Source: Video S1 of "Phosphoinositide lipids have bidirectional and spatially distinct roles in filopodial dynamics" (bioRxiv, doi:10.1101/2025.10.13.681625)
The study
The authors film filopodia, thin actin-rich protrusions, on axonal growth cones of Xenopus laevis retinal ganglion cells, grown from embryonic eye explants on laminin. They ask how phosphoinositide lipids relate to filopodial movement, using lipid-binding probes, drugs and statistical analysis of fluctuations.

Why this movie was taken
It shows the lipid probe in a live growth cone, with no inhibitor mentioned for this movie. The paper says BDNF (a growth factor) was added to the medium before imaging; the caption does not restate this. Green: GFP-TAPP1-3xcPH, a probe that binds the lipid PI(3,4)P2. Magenta: GAP43-RFP, a plasma membrane marker; overlap looks pale or white. Single merged panel, both colours acquired simultaneously with shallow-angle (HILO/TIRF-type) illumination. One frame every 2 s for about 4 min; printed clock 00:00 to 03:56 (min:s). Scale bar 5 µm.

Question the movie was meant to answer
Where is the PI(3,4)P2 probe in the growth cone and its filopodia, and does its distribution change over time as the filopodia move?

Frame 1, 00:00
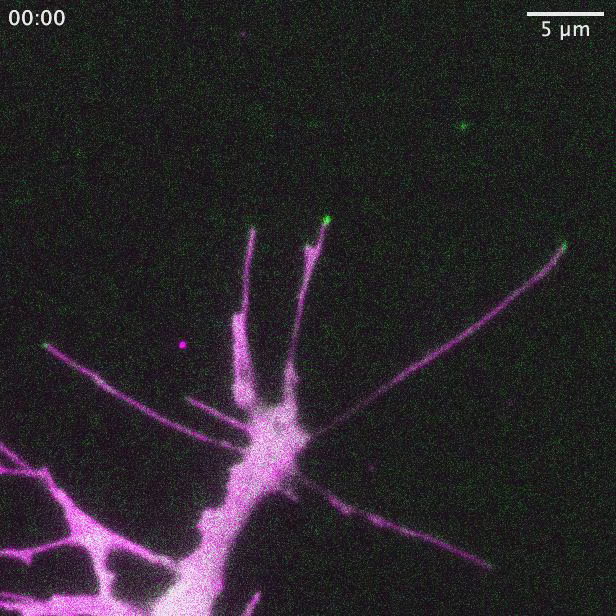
This is the tip of a frog retinal axon, where a growth cone uses filopodia to explore laminin and pull or steer the axon forward. Each filopodium is a bundle of actin filaments wrapped in membrane. In other work, actin subunits add mainly at the tip while the bundle flows rearward, so the balance of the two, along with adhesion, sets whether it extends, stalls or retracts. PI(3,4)P2 is a scarce signalling lipid, made largely by dephosphorylating PI(3,4,5)P3 or phosphorylating PI4P, and it can recruit actin regulators. The TAPP1 probe reports where it is accessible, with GAP43-RFP as the membrane reference; the test is whether probe enrichment changes as filopodia move.

At the start, the growth cone is compact with little lamellipodial veil, and several filopodia radiate from it, the longest about 20 µm. Their shafts carry mostly GAP43, but one forward filopodium has a strong probe spot at its very tip, with weaker spots on the long side filopodia and none obvious on its forward neighbour. Tips of the same cell therefore differ in PI(3,4)P2. Probe in the growth cone body and axon may largely reflect thickness and unbound cytosolic probe. One frame cannot say which filopodia are growing.

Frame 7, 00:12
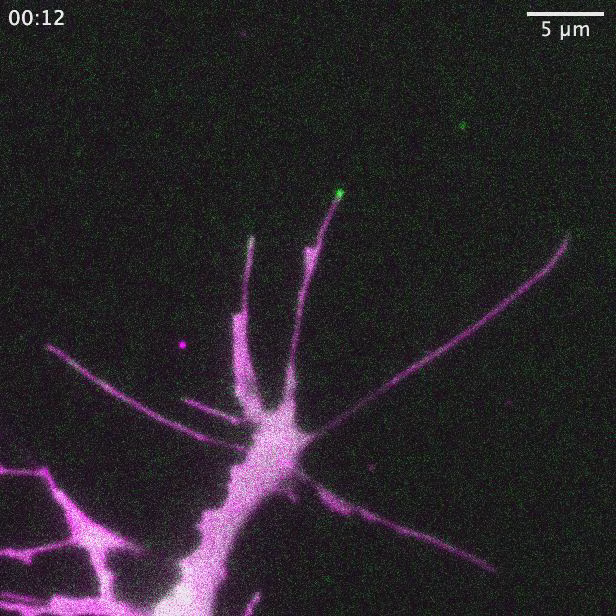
The forward filopodium with the strong PI(3,4)P2 probe spot is extending: its tip advances steadily by about 1.9 µm in 12 s (roughly 9-10 µm/min) and the spot stays at the tip throughout. The swelling on its shaft hardly moves, so the length is gained beyond it, probably by actin assembly at the tip outpacing rearward flow; actin itself is not labelled.

Its forward neighbour retracts by about 0.7 µm, with only a pale mix of probe and GAP43 at its end. The link with growth is not strict, however. The longest side filopodium creeps out about 0.6 µm as its weak tip spot fades, and the opposite one loses its spot while barely changing length. Tip enrichment can therefore change within seconds, although a weak spot could also dim if the tip tilts out of the illumination.

The adjacent branched process's bridge to the axon dims at about 00:08, but a blurred trace still spans the gap and the rest of the process keeps its shape. It has therefore more likely lifted off the laminin than snapped and recoiled.

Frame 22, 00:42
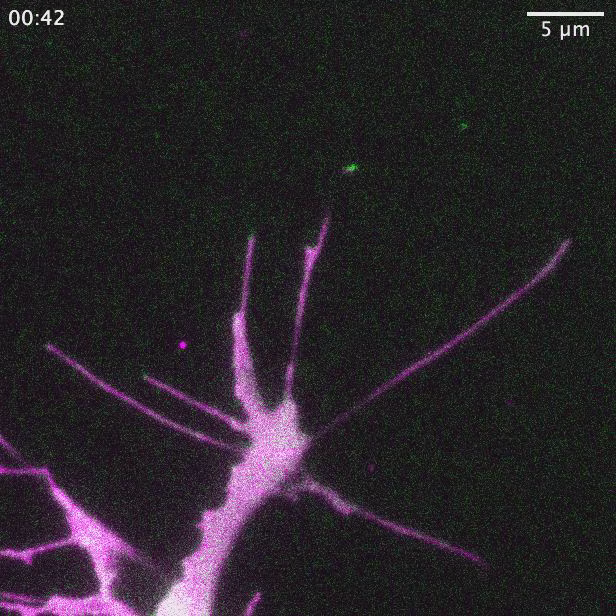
The leading forward filopodium has stopped growing. Its tip advances about another 2 µm by 00:22, then stalls, and only afterwards does the PI(3,4)P2 probe stretch back along the end of the shaft (00:28-00:32). The distal shaft then fades, leaving a probe-rich spot about 3 µm beyond the visible GAP43 shaft by 00:42. Either this stretch has lifted out of the thin illuminated layer while the tip remains near the laminin, or it is thinning or breaking and leaving tip membrane attached; this frame cannot decide.

The forward neighbour gains a clear tip spot from about 00:16 to 00:36, then largely loses it, yet its length barely changes. PI(3,4)P2 can therefore build up at a stalled tip. Conversely, the short side filopodium extends about 3 µm, mostly after 00:22 at roughly 7 µm/min, with only faint tip probe. Strong enrichment thus seems neither sufficient nor required for extension, and probably acts alongside local actin regulators and adhesion.

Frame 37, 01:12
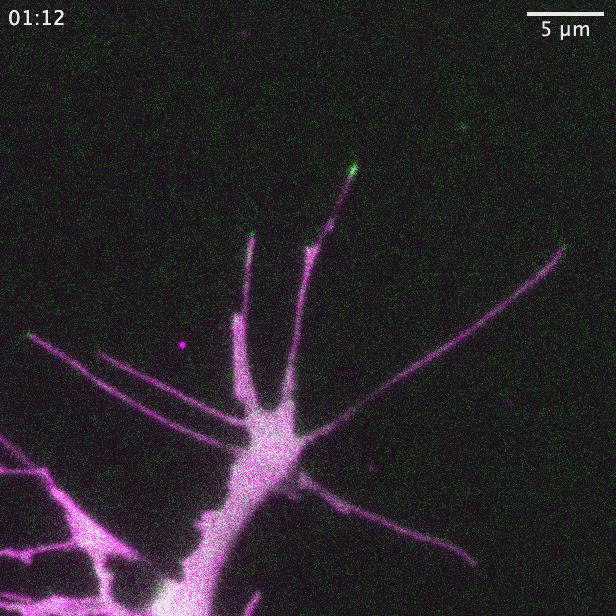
The leading forward filopodium has not broken. Its distal GAP43 shaft returns at 00:44, bows sideways, fades again from 00:56 to 01:00, and runs straight to the tip by 01:04, favouring the earlier idea that it had risen out of the thin illuminated layer. The probe-rich tip barely moves, so it was probably anchored while the slack shaft bent, then straightened. Its spot dips briefly at 00:52, so tip brightness may partly reflect height.

The forward neighbour makes an excursion: a dim, bent end lengthens it by about 1.5 µm by 00:50, then it shortens by nearly 2 µm by 01:08. Early in the retraction PI(3,4)P2 probe slides about 2 µm down the shaft within 8 s, leaving GAP43 alone at the tip, then reaches the tip again by 01:12-01:14. Rearward flow could carry it down but not back, so local lipid turnover or two-way transport is more likely.

The short side filopodium extends about 3.4 µm, initially at 10-12 µm/min, and slows as its faint tip probe fades after 00:56. Its longer neighbour gains about 1.4 µm with a weak tip spot, whereas the longest filopodium shortens about 0.5 µm with faint tip probe. PI(3,4)P2 may accompany growth in some filopodia, but its presence does not dictate direction.

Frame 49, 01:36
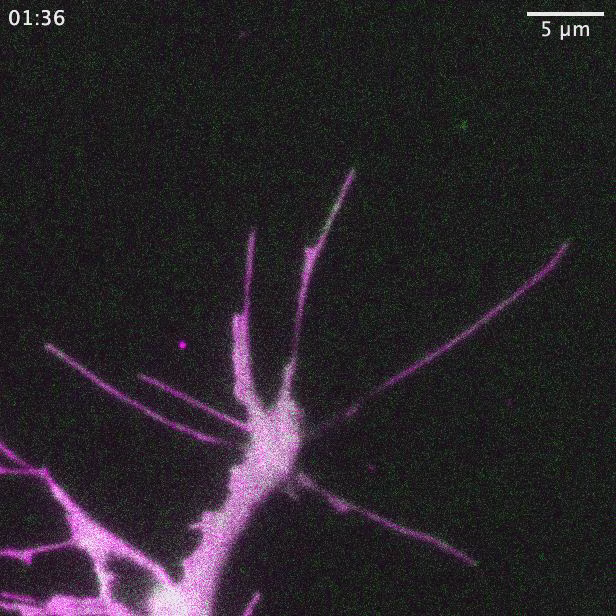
Filopodia now switch from extension to retraction, each in its own way. The short side filopodium gains about 1 µm, kinks near its base at 01:24, then by 01:28 is straight and about 4 µm shorter. That is too abrupt for ordinary rearward actin flow; its tip probably lost adhesion and the slack shaft recoiled or was drawn into the growth cone. Its longer neighbour grows about 1 µm with a PI(3,4)P2 probe spot peaking at 01:20, then retracts over 2 µm as a pale probe-GAP43 mix spreads along its distal shaft. The forward neighbour likewise extends about 1 µm with a crisp tip spot, then loses both. Here enrichment tracks growth better than before.

In the leading filopodium, the probe leaves a stationary tip after 01:20 and shifts about 3 µm rearward (roughly 10 µm/min). GAP43 still marks the tip, so tilting alone cannot explain this; rearward transport or local lipid turnover could.

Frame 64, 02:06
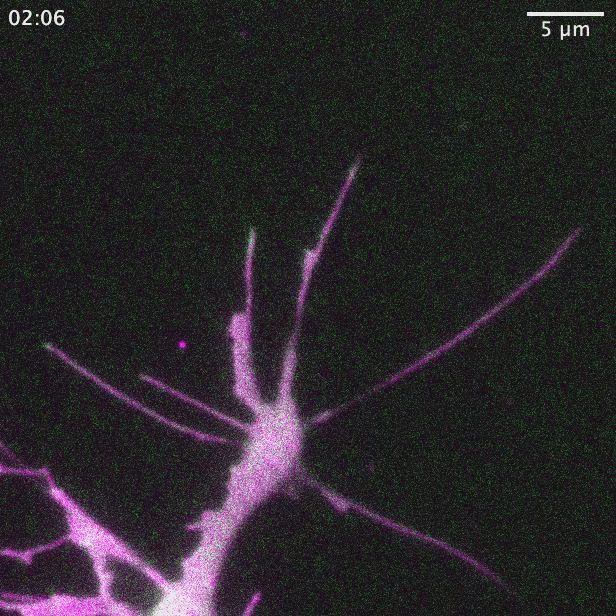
The growth cone is still exploring, and its clearest growth now occurs where PI(3,4)P2 probe is least obvious. The side filopodium nearest the axon, on the longest filopodium's side, extends about 2.8 µm at a fairly steady 5-6 µm/min, and the longest gains over 1 µm, mostly by 01:52. Neither has a strong tip spot, so low PI(3,4)P2 seems compatible with net actin assembly.

The forward neighbour seems to gain about 1.4 µm between 01:40 and 01:44, but its angled end appears almost at once, faint and then bright, so a raised tip has probably dropped back toward the laminin. It then shortens steadily by a similar amount, at roughly 4 µm/min, while probe builds up along its last micrometre. Here enrichment accompanies retraction.

In the leading filopodium, the shaft patch stays in place until about 01:56, arguing against continuous rearward transport. The tip advances about 1 µm, mainly from 01:52 to 02:00, and by 02:06 probe is concentrated just behind it, suggesting local renewal or recruitment.

The branched process's bridge to the axon is intact around 01:36-01:40, blurs by 01:48, and returns by 02:06, as expected if it repeatedly lifts and settles.

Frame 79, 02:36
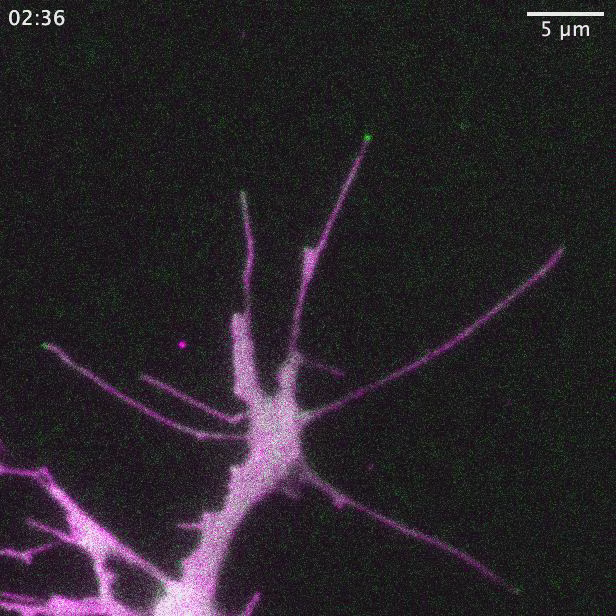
The growth cone is now both restarting old filopodia and making a new one. The forward neighbour shortens slightly until 02:16, then a crisp PI(3,4)P2 probe spot forms at its tip and it extends about 3 µm by 02:32, at roughly 12 µm/min. When growth stops, the probe spreads back along the end of the shaft. Here tip enrichment could help recruit actin assembly factors, or could follow from their activity.

The leading filopodium does not follow that order. Its probe lies along the last micrometre or so of shaft and nears the tip by 02:28. The tip then advances over 1 µm by 02:36 while faint for both markers, the patch stays behind, and a crisp spot appears at the new tip only at 02:36. Either the spot re-formed late or a raised tip hid it.

Other tips also break the rule. The longer neighbour of the short side filopodium gains a tip spot while barely moving. A bud near the leading filopodium's base becomes a branch of about 3 µm by 02:36, without obvious tip probe, probably a new actin bundle pushing out membrane. The longest filopodium retracts about 1.5 µm by 02:30, then stalls, showing that each filopodium is regulated locally.

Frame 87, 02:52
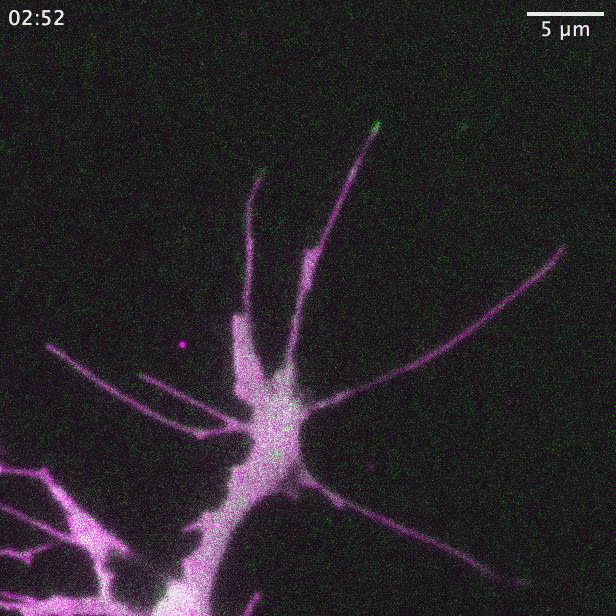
The two forward filopodia are extending together, each with PI(3,4)P2 probe concentrated at its tip. The forward neighbour resumes as a crisp spot forms between 02:38 and 02:42, gaining about 1.2 µm by 02:46 (roughly 9 µm/min). The spot then fades as growth slows and the end bends toward the leading filopodium, so either lipid loss or tilt could explain the dimming. The leading one advances about 1 µm at a steadier 3-4 µm/min, keeping its spot after a brief dip at 02:38. Similar enrichment thus accompanies different speeds, so it does not set the rate. The side filopodium nearest the axon shows a small tip spot around 02:36-02:40, then bends at a nearly fixed tip.

The new branch at the leading filopodium's base is gone by 02:40. At 02:38 it dims along its whole length instead of shortening from its tip, so it has probably lifted out of the thin illuminated layer.

The short side filopodium's kinked base straightens and merges with its longer neighbour's by 02:44, while both tips stay nearly fixed. Their shafts have probably zipped together by adhesion, or been drawn together by movement of the growth cone edge.

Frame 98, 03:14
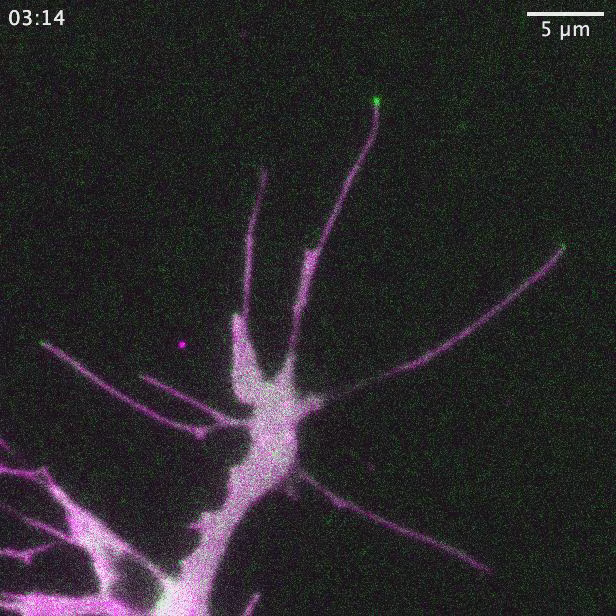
The leading forward filopodium is in its clearest sustained growth with PI(3,4)P2 at the tip. After a pause until 02:56 it extends about 1.6 µm at a fairly steady 5 µm/min, while its probe spot sharpens and stays at the very end as the shaft curves behind it. Ongoing actin assembly probably drives the growth, with local lipid renewal keeping the spot in place.

Its forward neighbour shows bright tip probe at 02:56 and 03:10, dim in between, with little net gain.

The side filopodium nearest the axon shortens about 2.5 µm. A faint tip spot at 02:56 is lost by 03:00, along with its angled end; that rapid loss suggests release or lifting.

At the longest filopodium's base, the growth cone pushes out a small lamellipodium-like veil by 02:56, which then narrows. The adjoining shaft dims while its tip stays fixed and gains a weak probe spot by 03:14, so the shaft has probably lifted off the laminin, and enrichment again occurs without growth.

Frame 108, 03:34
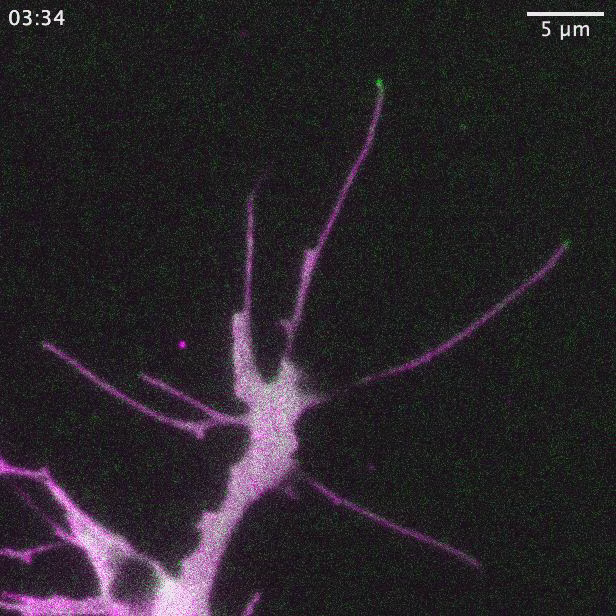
The growth cone is mostly holding its filopodia, with growth confined mainly to the leading one. That filopodium creeps forward at about 2-3 µm/min until 03:30, then gains about another 0.5 µm by 03:34, keeping PI(3,4)P2 probe at its tip. The spot dims slightly around 03:30, before the faster step, so brightness does not predict speed. Near its base a small bud appears by 03:20 and remains under 1 µm, perhaps an actin bundle or membrane fold that has not matured.

The forward neighbour retracts over 1 µm by 03:28 without a tip spot, at a rate ordinary rearward flow could explain. By 03:34 a faint angled line continues beyond its visible end, so part of the shortening is probably distal shaft lifting off the laminin.

The short side filopodium's longer neighbour makes a small excursion in which probe and movement agree: its tip creeps out about 0.5 µm as probe brightens at 03:20-03:24, then slips back as the spot fades. The longest filopodium, by contrast, keeps a tip spot with barely any growth. Enrichment can thus track movement at one tip and persist at another that is almost stalled.

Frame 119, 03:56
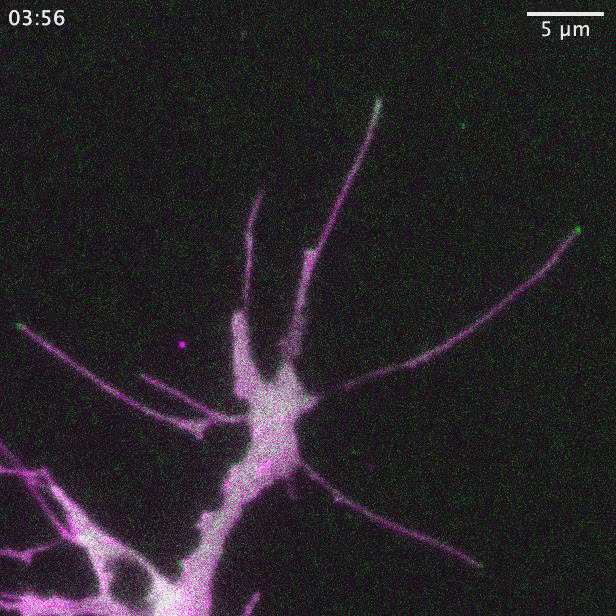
Growth now passes from the leading filopodium to the two on its flanks, and PI(3,4)P2 follows movement closely in only some of them. The leading tip drops back about 1 µm between 03:34 and 03:36, as its probe spot gives way to a pale mix with GAP43 along the end of the shaft. That is too fast for ordinary rearward flow, so slackening, release or tilt probably contributed. A spot re-forms at the stalled tip by 03:44, the tip regains about 0.9 µm by 03:52, and the same abrupt loss recurs by 03:54. Lipid gathering before regrowth could help recruit actin assembly factors, but the abrupt losses cannot be read as actin disassembly.

The short side filopodium's longer neighbour extends about 2 µm at about 6 µm/min from 03:36, starting before a weak spot appears around 03:46-03:48. The longest gains about 1.2 µm, mostly before its spot is brightest. The forward neighbour's angled end returns, supporting the idea that it had lifted, then shortens without a spot.

Over the movie, tip PI(3,4)P2 turns over within seconds, neither required nor sufficient for growth.

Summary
A frog retinal growth cone explores laminin with filopodia whose length depends mainly on actin assembly at the tip, rearward flow and adhesion; none of these is labelled here. Each filopodium behaves largely independently. The leading one finishes about 8 µm beyond its starting tip position, growing in bursts: about 4 µm by 00:22, then a long stall, then renewed advance from about 01:52 to 03:34 with pauses. The short side filopodium extends quickly until about 01:20, then loses about 4 µm by 01:28, probably by losing adhesion and recoiling. Its longer neighbour and the longest filopodium gain and lose smaller lengths. A branch forms by 02:36 and fades in place by 02:40, and two side shafts join near their bases by 02:44. Several abrupt length changes are probably ends lifting out of, or settling into, the thin illuminated layer. PI(3,4)P2 probe gathers at tips, fades or moves along distal shafts within seconds. It could help recruit actin regulators, but local assembly, flow and adhesion must also decide each filopodium's movement.

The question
The movie answers this clearly for location and change, and only partly for the link with movement. PI(3,4)P2 probe concentrates in small spots at some tips (00:00, 03:14) and at times lies along distal shafts (02:06, 03:56), while GAP43 marks whole shafts. Signal in the growth cone body may be largely thickness and unbound probe. Enrichment accompanies extension at 00:00-00:12, 02:20-02:32 and 02:56-03:14. However, tips stall with probe (00:42-01:12), one retracts as probe builds up (01:44-02:06), and filopodia extend without an obvious spot (01:36-02:06). Frame by frame, tip probe and tip speed correlate weakly at best (rank correlations of about 0 to 0.4 in six filopodia). Tip PI(3,4)P2 is therefore associated with growth in some filopodia but is neither required nor sufficient. Similar variety among tips is known for ENA and VASP in these growth cones (PMC5626553). Cause could also run the other way: in the same paper's other movie, tip spots are nearly all gone within about 90 s of low-dose latrunculin B, so the lipid enrichment may depend on actin assembly. Height changes and the few filopodia prevent a causal conclusion here.

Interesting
1. Probe often spreads down the distal shaft as growth stops (00:28-00:32, 02:32, 03:36) and gathers at the tip before or as growth resumes (01:12, 02:20, 03:44). In the forward neighbour it moves about 2 µm down the shaft and then back to the tip (00:50-01:14), which rearward flow alone cannot do. A tip trap for the lipid or its enzymes may open and close. Moderate confidence; the leading filopodium's advance at 02:28-02:36 is an exception. Test: tip-to-shaft kymographs, FRAP, and a lipid-binding-dead probe.

2. The leading shaft disappears, bows and straightens while its tip stays put (00:42-01:04). The tip may be a discrete adhesion supporting a slack, raised shaft. Fairly confident about lifting, less about adhesion. Test: 3D imaging with labelled integrin or talin, and varied laminin density.

3. The bases of the longest filopodium and of the paired side filopodia opposite sit about 2 µm farther forward by 03:56, as does the growth cone edge between the forward filopodia, while the base nearest the axon moves less than 1 µm. The growth cone may be advancing along anchored filopodia, also drawing the side shafts together. Low to moderate confidence. Test: longer recordings with traction force imaging, and laser-cutting single filopodia.

